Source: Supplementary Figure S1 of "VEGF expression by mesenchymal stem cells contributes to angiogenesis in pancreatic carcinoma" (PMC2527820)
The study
The authors examine migration of human bone marrow MSC, their relation to blood vessels, and their VEGF production, in culture and in athymic nude mice carrying orthotopic human pancreatic tumours (MIA-PaCa-2).

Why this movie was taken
It is fluorescence intravital microscopy of the surgically prepared, inflamed cremaster muscle of an anaesthetised mouse, a non-tumour tissue; a companion movie covers the tumour. The identification rests on the file number and the text citing S1 for the cremaster. MSC carrying a lentiviral eGFP marker were injected through the left carotid artery, 100,000 cells in 0.2 ml saline per injection, up to four injections about 15 min apart. eGFP marks the injected cells; no vessel stain is described. Single greyscale panel, 40x saline immersion objective. The clock reads 14:29:26:37 in the first frame and 14:33:23:37 in the last; recording may not be continuous. No scale bar is visible.

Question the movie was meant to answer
Do injected MSC appear in the muscle's vessels, and how do they behave there?

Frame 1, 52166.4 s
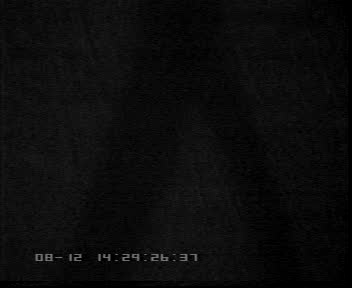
The cremaster is a thin muscle sheet fed by arterioles that divide into capillaries and drain into converging venules. In inflamed cremaster, endothelium of the postcapillary venules typically presents P- and E-selectin, ICAM-1 and VCAM-1, so leukocytes roll, stick and crawl out. The experiment asks whether human MSC delivered into the arterial blood reach this bed, and whether they then flow past, adhere like leukocytes, or simply jam. In other studies, culture-expanded MSC, often 15–30 µm across in suspension, commonly lodge in precapillary arterioles and capillaries, so an arrested cell need not be a specifically adherent one. Cells leaving the left carotid must also pass through the circulation to reach this muscle, and many are probably trapped on the way.

At this moment the muscle holds no detectable eGFP-bearing MSC. A vessel with two limbs meeting in a common trunk shows only as a dark shadow, probably because haemoglobin in its blood absorbs light against faintly autofluorescent muscle. Without visible flow, I cannot tell a dividing arteriole from merging venules, although the broad, soft-edged limbs would suit venules. Unlabelled blood cells and endothelium are invisible here, so this frame serves as the baseline: a vessel junction awaiting any labelled cell, with inflammation known only from the preparation.

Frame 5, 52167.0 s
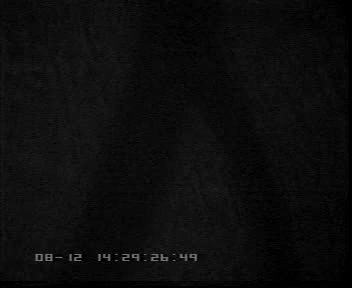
The muscle did not visibly change: both limbs of the vessel and their common trunk remain dark, and no eGFP-bearing MSC enters or sits in them. The two frames together say more about arrest than about passage. A cell stuck to endothelium or wedged in a lumen should glow in the same place in both, so none appears to be lodged in the part of the junction that is in focus. A freely flowing cell is harder to exclude. In cremaster venules, blood typically moves at around a millimetre per second or faster, so a cell could cross a field this small in a fraction of a second, between frames or as a streak too faint to register.

The blood is probably still flowing, but unlabelled red cells give no signal that would show it, so the vessel's identity as arteriole or venule stays open.

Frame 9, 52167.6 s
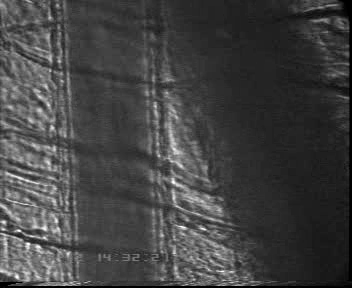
The muscle is now seen by what appears to be transmitted light, and the clock has jumped to 14:32, so about three minutes of biology are missing. A paired arteriole and venule probably supply and drain this tissue. The narrower vessel has straight, layered walls, as expected where smooth muscle wraps the endothelium and sets resistance. Its neighbour is wider, darker and thin-edged, as expected of a venule holding a deep blood column. The smooth lumens would fit red cells moving too fast to resolve, but flow is not shown. Striated fibres, and perhaps capillaries, cross the pair obliquely.

The vessels diverge around a wedge of muscle much like the earlier shadow. If this is the same site, my "junction" with a common trunk may instead have been this pair lying side by side.

A small, oblique bright speck already lies over the venule's dark blood column. It could be an eGFP-bearing MSC or fragment shining through the lamp light, debris, or simply something that scatters light; this illumination cannot say which. The venule would be the likelier site for leukocyte-like adhesion, the arteriole the route of delivery.

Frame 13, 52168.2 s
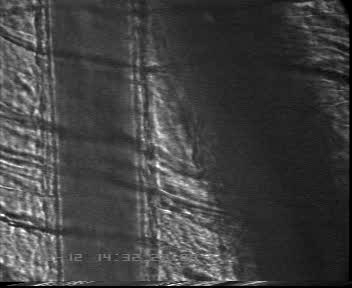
The vessels did not measurably change calibre: the arteriole, its thicker-edged neighbour the venule and the muscle between them all shifted together by about the same amount. The walls kept their spacing, so this is not vasomotion. The whole sheet was carried along, either by the operator moving the stage or by breathing or a muscle twitch; one displacement cannot separate these.

The dark strands crossing the arteriole kept their places along its walls and run through on both sides, parallel to the muscle fibres. They therefore probably lie above or below it, as fibre borders or capillaries, rather than branching from it.

The bright speck over the venule was carried with the sheet, so it belongs to the tissue or to something held by it, and is neither a mark in the light path nor a cell moving with the blood. No other rounded body is resolved against the walls. For the arteriole this is expected, since leukocytes typically adhere in venules; the venule's edge is too soft to rule them out. Flow remains unresolved, and whether the speck is an MSC is open.

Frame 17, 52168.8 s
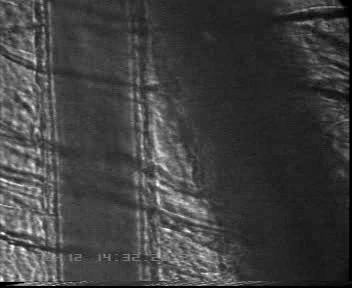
The muscle was carried along again as one rigid sheet, this time back along the vessel pair, and the vessels did not respond. The arteriole and venule keep their widths, and the strands crossing the arteriole slide along its axis with their spacing intact. The move was over in about the first half of the interval, and the tissue then held still. Contraction of local fibres is now less likely, because it should pull along the fibres, whereas the sheet moved mainly across them. The reversal came within a fraction of a second by the clock, which either a breath or a hand on the stage could produce.

The shift exposes a dark, bright-edged strand that meets the venule's far side at an angle slightly different from its neighbours. It may be a small tributary draining the muscle, or a fibre border; no moving blood distinguishes them.

The bright speck over the venule moves back with the sheet, which again ties it to the tissue. No other adherent body is resolved along either wall, and this light alone cannot show whether the speck carries eGFP.

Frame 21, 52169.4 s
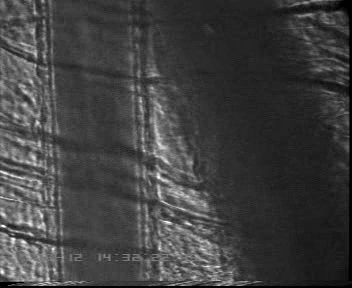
The vessels again show no response of their own. The muscle sheet changes direction once more along the axis of the arteriole-venule pair, slowly at first and then faster, while both walls of the arteriole keep their spacing. Outward, back and outward again within about half a second by the clock is quick enough for breathing or for an operator's hand on the stage, and neither can yet be preferred.

The strands crossing the arteriole now read more continuously over its lumen, probably because focus has shifted slightly toward their plane. This supports fibre borders or capillaries lying above or below the vessel. One of them roughly lines up with a dark strand on the venule's far side, so that possible tributary may instead be a structure crossing the venule too, though the dense blood column hides most of the connection.

The bright speck over the venule travels with the tissue once more. No other rounded body is resolved in either lumen, and red-cell flow remains undetectable in this light.

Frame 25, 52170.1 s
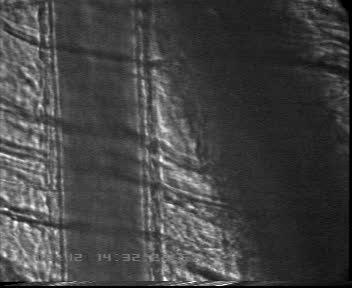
The arteriole still shows no tone change: its wall spacing and layered borders persist while the muscle sheet slides further along the vessel pair. Most of this displacement came early and then nearly stopped. Irregular start-stop travel suits an operator scanning along the vessels, although breathing remains possible because the sheet has already reversed within a fraction of a second.

A small curved dark contour on the edge of the muscle wedge beside the venule kept its position relative to neighbouring strands. It is therefore not a rolling cell. It may be a fold in the venule wall or a short capillary loop; a firmly adherent leukocyte would also stay fixed, but no rounded body is resolved.

More of the wedge, including another oblique dark strand, has come into view as the vessels continue to separate. Its alignment with the other strands suggests a fibre border, though a capillary is possible. The bright speck over the venule is carried toward the edge of the view and lost there with its patch of tissue. Blood flow remains unreadable.

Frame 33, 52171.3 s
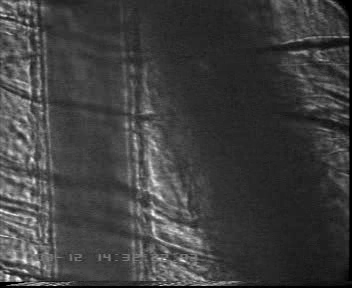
The vessels still do not respond; the sheet they lie in is now carried back the way it came. After a short rest, the arteriole, venule and wedge move quickly along the vessel pair, blur and sharpen again, while the arteriole keeps its wall spacing. The return takes only about a quarter of a second by the clock, so its speed cannot separate a breath from a stage movement; the brief blur suggests that focus moved too.

The bright speck over the venule returns into view and keeps its exact place relative to the crossing strands throughout the swing. Something held by the tissue, rather than a cell carried by blood, is therefore secure, although its identity is not.

The bright-edged strand on the venule's far side, probably the one noted earlier, is now sharply resolved. It slants against the neighbouring fibres, making a fibre border less likely and a small tributary more plausible, although the venule's blood column hides any opening and no flow is resolved.

A small dark spot on the arteriole's outer wall, like the curved contour beside the venule, travels with the tissue. It sits where a strand crosses, so overlapping tissue is likelier than a clinging cell.

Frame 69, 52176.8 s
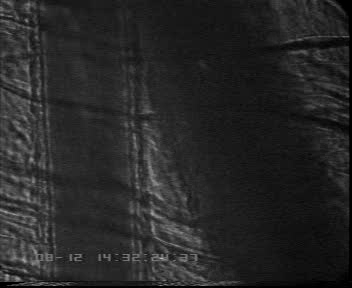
The muscle has come to rest, and neither vessel changes calibre: the arteriole's layered walls, the venule's edges and the crossing strands all hold their positions for about 1.5 s by the clock. This stillness is evidence against breathing as the cause of the earlier swings, since an anaesthetised mouse typically breathes about once a second or faster and no cycle of displacement appears. An operator stopping on a chosen site fits better.

The lumens and muscle darken together late in the interval, so this is probably the lamp being turned down, perhaps ahead of fluorescence, rather than a change in blood content.

The bright speck over the venule stays fixed with the resting muscle, so it is not carried by flow. Because it travelled with the sheet when that moved, a mark in the light path is excluded; an adherent cell or fragment, debris or overlying tissue remain. Late on it keeps its excess over the darkening venule, a first hint that its light does not come from the lamp.

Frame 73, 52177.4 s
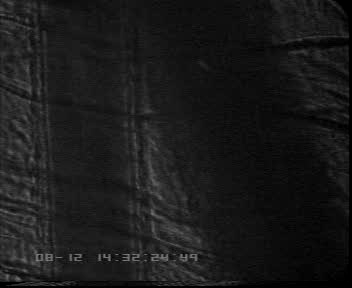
The vessels did not visibly respond: the arteriole's walls, the venule's edges and the crossing strands hold their places while the whole sheet dims. The clock advances only about 0.12 s if its last field is hundredths, too short for blood content or tone to explain such even darkening, so the transmitted lamp is probably still being turned down.

The dimming makes the speck over the venule more interesting. The muscle and walls fade strongly, yet the speck's excess light holds steady and it now stands out as a short oblique mark in the same place. Light that does not fall with the lamp could be emission from an eGFP-bearing MSC, if fluorescence excitation is already on; autofluorescent debris would also persist. Free flow at venular speeds would already have carried a cell away, and the speck's earlier travel with the tissue argues against rolling. Whether it lies inside the venule, and whether it is an MSC, is unresolved; further darkening should test the emission.

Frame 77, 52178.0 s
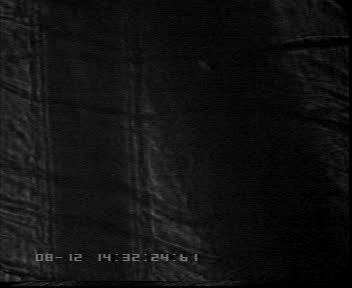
The vessels again show no response: the arteriole walls, venule edges and wedge hold their places while the sheet fades further over about 0.12 s, as expected if the transmitted lamp is still being lowered.

The speck over the venule passes the test set earlier. It keeps its place and its excess brightness, perhaps gaining slightly, while the muscle around it darkens. Its light therefore probably does not come from the lamp, which favours emission from an eGFP-bearing MSC, although autofluorescent debris would behave the same way. Across the last two intervals, about 0.24 s, it does not visibly shift. Leukocytes in inflamed venules typically roll at tens of micrometres per second and would have moved several micrometres, so firm arrest fits better than ordinary rolling. Its earlier travel with the sheet points the same way, because a rolling cell would have slipped relative to the strands.

Whether it sits in the lumen, on the wall or in tissue above is unresolved.

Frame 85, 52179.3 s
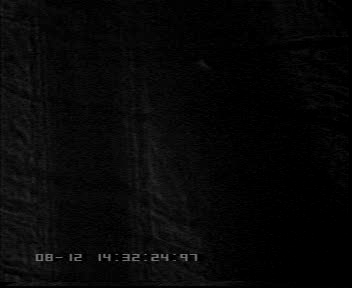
The vessels show no response. The arteriole walls, venule edges and muscle wedge hold their places as the sheet fades steadily towards black over 0.36 s of clock time, as expected if the transmitted lamp is still going down.

The bright object over the venule keeps its position and light, so its stillness has lasted about two seconds since the muscle came to rest. A leukocyte rolling at typical speeds would have moved tens of micrometres, making arrest the stronger reading if this is a cell in the lumen. With less background it has a slightly brighter end and a short oblique tail.

Its size argues for caution. It spans only about an eighth of the arteriole's width, probably under 10 µm, which is small for a whole cultured MSC. A cell fragment, a partly obscured MSC or autofluorescent debris all remain possible. No second emitter appears elsewhere in either vessel.

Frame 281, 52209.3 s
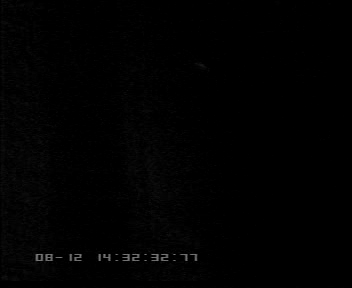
The small object over the venule stays put, now for about 7.8 s more by the clock, which makes arrest far more likely if it is a cell in blood. A leukocyte rolling at typical venular speeds would have gone roughly a hundred micrometres or more, whereas this object stays within a fraction of its own length, and its flickers of outline and position remain within the noise. Neither crawling nor spreading can be claimed.

The muscle fades mostly in the first second or so, then settles at a glow much fainter than in the baseline view, with the vessels as shadows. This is probably autofluorescence without the lamp, so eGFP should now be readable. The wedge and arteriole also hold their places, so neither the tissue nor the object on it moved.

No second emitter is seen lodged or passing. MSC are therefore scarce here at best, though a fast passage could be missed, and the lone object is still small for an intact one.

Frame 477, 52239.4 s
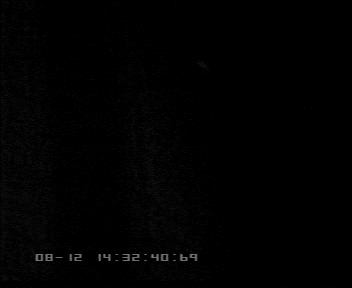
Nothing visibly changed in the muscle. The small emitter over the venule holds its place for another 7.9 s by the clock, bringing its stillness to more than 17 s since the muscle came to rest. If it is a cell in the lumen, this supports firm arrest or lodging over rolling, but it does not exclude crawling. Leukocytes in inflamed venules typically crawl around 10 µm per minute, and cultured MSC generally migrate more slowly, so either might move only a few micrometres or less in this time, close to what this faint spot can show.

Its outline and brightness fluctuate back and forth without a trend, as noise would produce, so no change of shape is shown. A cell fragment or autofluorescent debris remains possible.

No second emitter lodges in either vessel or is caught passing. Cells moving at a millimetre per second could still have crossed too fast and too faintly to register, so the evidence is stronger against additional arrested cells here than against passage.

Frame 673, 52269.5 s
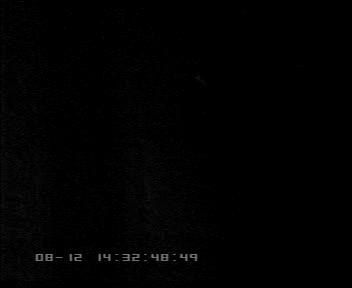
The emitter over the venule finally moves, and the muscle moves with it. It stays in place for about another five seconds by the clock. It then steps about half its own length along the vessel pair, dims almost to noise twice for a fraction of a second, and at the very end travels back past its starting point by more than its own length.

The movement alone could suggest release into slow rolling, since ten or so micrometres per second is within the leukocyte range. However, during the small step the muscle wedge's faint glow shifts the same way by the same amount, and the object keeps its oblique posture instead of tumbling. Carriage with the tissue, as the stage or muscle moves, therefore fits better than detachment. The brief dimming coincides with this disturbance, so a passing loss of focus is likelier than a change in the emitter itself.

The object is thus attached to or embedded in the tissue: an arrested MSC or fragment, or autofluorescent debris. No second emitter appears.

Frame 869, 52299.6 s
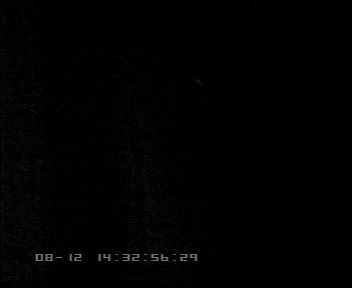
The emitter over the venule is held by the tissue rather than carried by blood, because the whole site is now swung widely and the emitter goes with it. Around 14:32:49 it travels along the vessel pair by more than ten of its own lengths within about a quarter of a second. It returns past its start by 14:32:50 and settles near 14:32:52, displaced by between one and two of its lengths. The arteriole's shadow and the wedge swing too, and the venule's far bank briefly enters the view. After settling, the wedge's glow and the emitter are offset from their former places by the same amount. A cell released into one-way flow would be swept on, so carriage is strongly favoured over rolling. It keeps its oblique posture and stays put for the last 4.5 s or so, having held its place in the tissue for over half a minute.

Swings of this size in both directions, with blurring, fit an operator moving the stage and refocusing, though a twitch or deep breath could contribute.

An arrested MSC or fragment, or autofluorescent debris within or outside the lumen, would all ride along. No second emitter appears.

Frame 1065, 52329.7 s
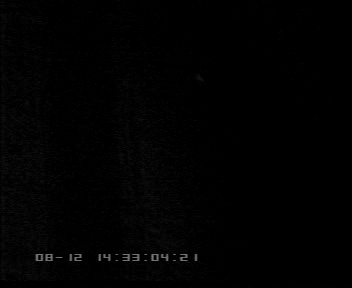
The muscle is quiet again, with no second eGFP-bearing cell convincingly arriving, while the emitter over the venule stays in place apart from a slow creep along the vessel pair. Over 7.9 s by the clock it drifts by well under half its own length. If it is under 10 µm long, that is a few micrometres at most, far slower than typical leukocyte rolling and still much too fast for ordinary MSC migration. The wedge's faint glow creeps the same way by a similar amount, so slow settling of the muscle explains it better than active movement.

The emitter has now stayed with this patch of tissue for about 40 s. That supports firm retention but cannot separate an adherent or wedged MSC fragment from autofluorescent debris. Its slight changes in outline and brightness remain within the noise, so they show no spreading.

Once, near 14:33:03, the arteriole's lumen holds a diffuse, elongated glow that is absent a tenth of a second before and after. An out-of-focus labelled cell at arteriolar speed would look like this, but so might video noise, and one appearance cannot decide.

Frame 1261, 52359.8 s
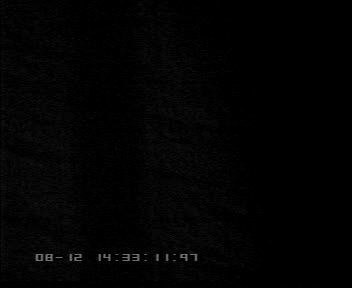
Two probable eGFP-bearing MSC now pass through the muscle in single file. From about 14:33:07 to 14:33:09 a leading body and a second, half an arteriole width behind, cross over the venule from its far side, turn sharply at the wedge and run along its edge toward its base, where they fade. Both follow the same narrow track, and its second leg lies on the curved dark contour seen earlier on the wedge, so that contour is probably a capillary or other small vessel. Each cell is drawn out along its path, to about a quarter of the arteriole's width while crossing, more than exposure blur explains, as if squeezed. They advance about one arteriole width per second, perhaps 50–80 µm/s. Speed alone would fit leukocyte rolling, about 64 µm/s in stimulated cremaster (PMC3603207), but a path across the venule and round a bend shows confined transit rather than rolling along the venule's wall. Muscle capillary red cells average roughly 240 µm/s in rat (PMC8087980), so large cells probably move slowly here.

The stationary emitter dims and returns in place several times, probably with focus, and does not join them. At 14:33:11.4 it starts moving with the tissue as the view shifts toward the wedge's base, and it is lost in that movement.

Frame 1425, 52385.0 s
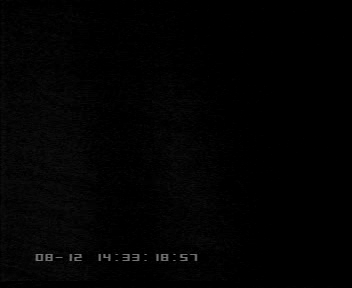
The emitter was not released when it vanished: the muscle had been moved, and when the same site comes back so does the emitter. From about 14:33:14.4 to 14:33:15.9 it is followed for a second and a half as the tissue is swept about, with the same small size, brighter end and oblique tail. It lies in the venule's shadow between the wedge and the glowing far bank, at about its former distance from that bank. Its preserved posture and place favour an arrested MSC or fragment, or autofluorescent debris, still held by the tissue. It has now kept to this patch for more than 50 s, beyond the 30 s commonly used to call a leukocyte adherent (PMC7700516), although that test does not show what it is or that it is in the lumen.

A second, passing MSC is unlikely, because the object moves with the landmarks rather than past them.

Afterwards the vessel shadows change place as the view keeps moving, so their differing widths cannot be read as vasomotion. By the end, no emitter is visible in this part of the muscle, which probably lies away from the emitter's site.

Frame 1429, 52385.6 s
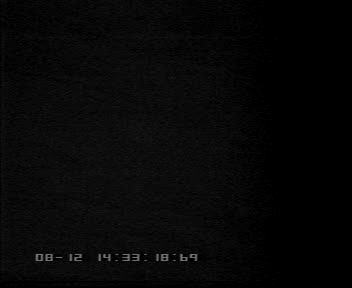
The muscle has probably been carried abruptly under the objective, taking its vessels with it. The clock advances only about 0.12 s, yet the dark vessel between two glowing strips of muscle is gone and a nearly even autofluorescent glow fills its place. Arteriolar constriction typically takes seconds, and a venule would not be expected to drain so completely this fast, so the loss of the shadow does not show vasomotion or emptying. A fast stage move by the operator fits best; a muscle twitch or a sudden focus change could also contribute.

The glow now reaches further before giving way to darkness on the far side. That darkness may be another broad vessel or simply the edge of the excitation light, and no wall is resolved to decide.

No eGFP-bearing MSC is seen in this patch. With the landmarks lost, its blankness says nothing about whether the earlier emitter remains attached at its original site.

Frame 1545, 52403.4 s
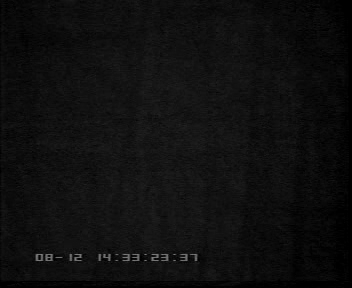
The muscle is probably still being searched rather than responding: its faint autofluorescence changes pattern several times a second by the clock, and no labelled cell appears. The far-side darkness fills with glow within about 0.5 s and stays filled, so the limit of the excitation light, which I had left open, is now unlikely. A broad blood-filled vessel or a gap beyond the tissue, carried out of view, fits better.

Near 14:33:19.8 narrow dark strands cross the glow, one running right across the muscle. They may be small blood-filled vessels or fibre borders, and nothing bright moves in them. Soft patches follow from about 14:33:20 and are gone a second later. They are too diffuse for a focused eGFP-bearing MSC, and defocused muscle or connective tissue is likelier. The faint parallel bands at the end may be muscle fibres.

The movie ends with two kinds of candidate MSC: a pair of elongated cells that passed in single file through a narrow vessel without stopping, and one small emitter held by the tissue near a venule for more than 50 s, compatible with an arrested cell or fragment but also with debris. Detectable MSC are scarce here, and fast passage could still be missed.

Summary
The cremaster's arteriole delivers blood and its paired venule drains it. In inflamed muscle, venular endothelium typically captures leukocytes, whereas MSC often lodge by size. At 14:29:26 a dark vessel shadow holds no detectable eGFP cell. By 14:32:22 transmitted light shows a straight, layered-walled vessel, probably the arteriole, beside a wider venule. Neither changes calibre, and red-cell flow is never resolved.

A small bright object lies over the venule from 14:32:22. It keeps its place among the crossing strands through two swings of the sheet, and as the lamp dims its light persists, so it probably emits. It rides a much larger excursion near 14:32:49–52 and settles with the tissue. Around 14:33:07–09 two elongated labelled bodies pass in single file along a narrow path across the venule, turn at the muscle wedge and run along its edge until they fade. The stationary object is carried out of view at 14:33:11.6, returns with the same site at 14:33:14.4–15.9, and is gone as the search moves on. No emitter is visible at 14:33:23.

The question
Yes, with limits. Labelled cells do appear: two, probably MSC, travel through what is probably a capillary at about one arteriole width per second without stopping in view. Nothing shows them rolling or adhering in the venule. One further emitter stays with tissue by the venule for more than 50 s, compatible with an arrested MSC or fragment, but it is small and could be autofluorescent debris or lie outside the lumen. No cell is seen to crawl or leave a vessel. The first and last frames hold no detectable labelled cell, but show different tissue or no shared landmarks. Faster passage could be missed, and one field cannot describe the whole muscle.

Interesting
First, the two passing cells keep to one narrow track, which falls on a curved dark contour at the wedge's edge, and each is drawn out along it. They are probably squeezed through a small vessel, slower than the roughly 240 µm/s averaged by capillary red cells in resting rat muscle (PMC8087980). In mouse lung, MSC moved through capillary segments in hops before arresting and did not roll (PMC7933415); here they keep going. Confidence is high for the passage, moderate for the vessel. A plasma dye and a calibrated scale would settle route and speed.

Second, the stationary emitter is shorter than the passing cells and gives less light than the second of them at its sharpest, which favours a fragment or a partly hidden cell, though debris remains possible. It lies well inside the venule's outline, where deep blood should absorb its light, so it may sit on the wall nearest the objective or in tissue above. Size alone is weak evidence, because the companion tumour movie's bright, round cell spans a similar fraction of its field and the magnifications cannot be compared. A membrane plus nuclear label, an endothelial label and an uninjected control would separate these.

Third, no adherent leukocyte is resolved in the venule despite the stated inflammation. Its blood column and soft focus may hide them, or recruitment may be modest here; confidence is low. Labelling leukocytes while imaging MSC would show whether both use the same endothelium, and blocking VCAM-1 could test whether MSC arrest depends on adhesion or on size.

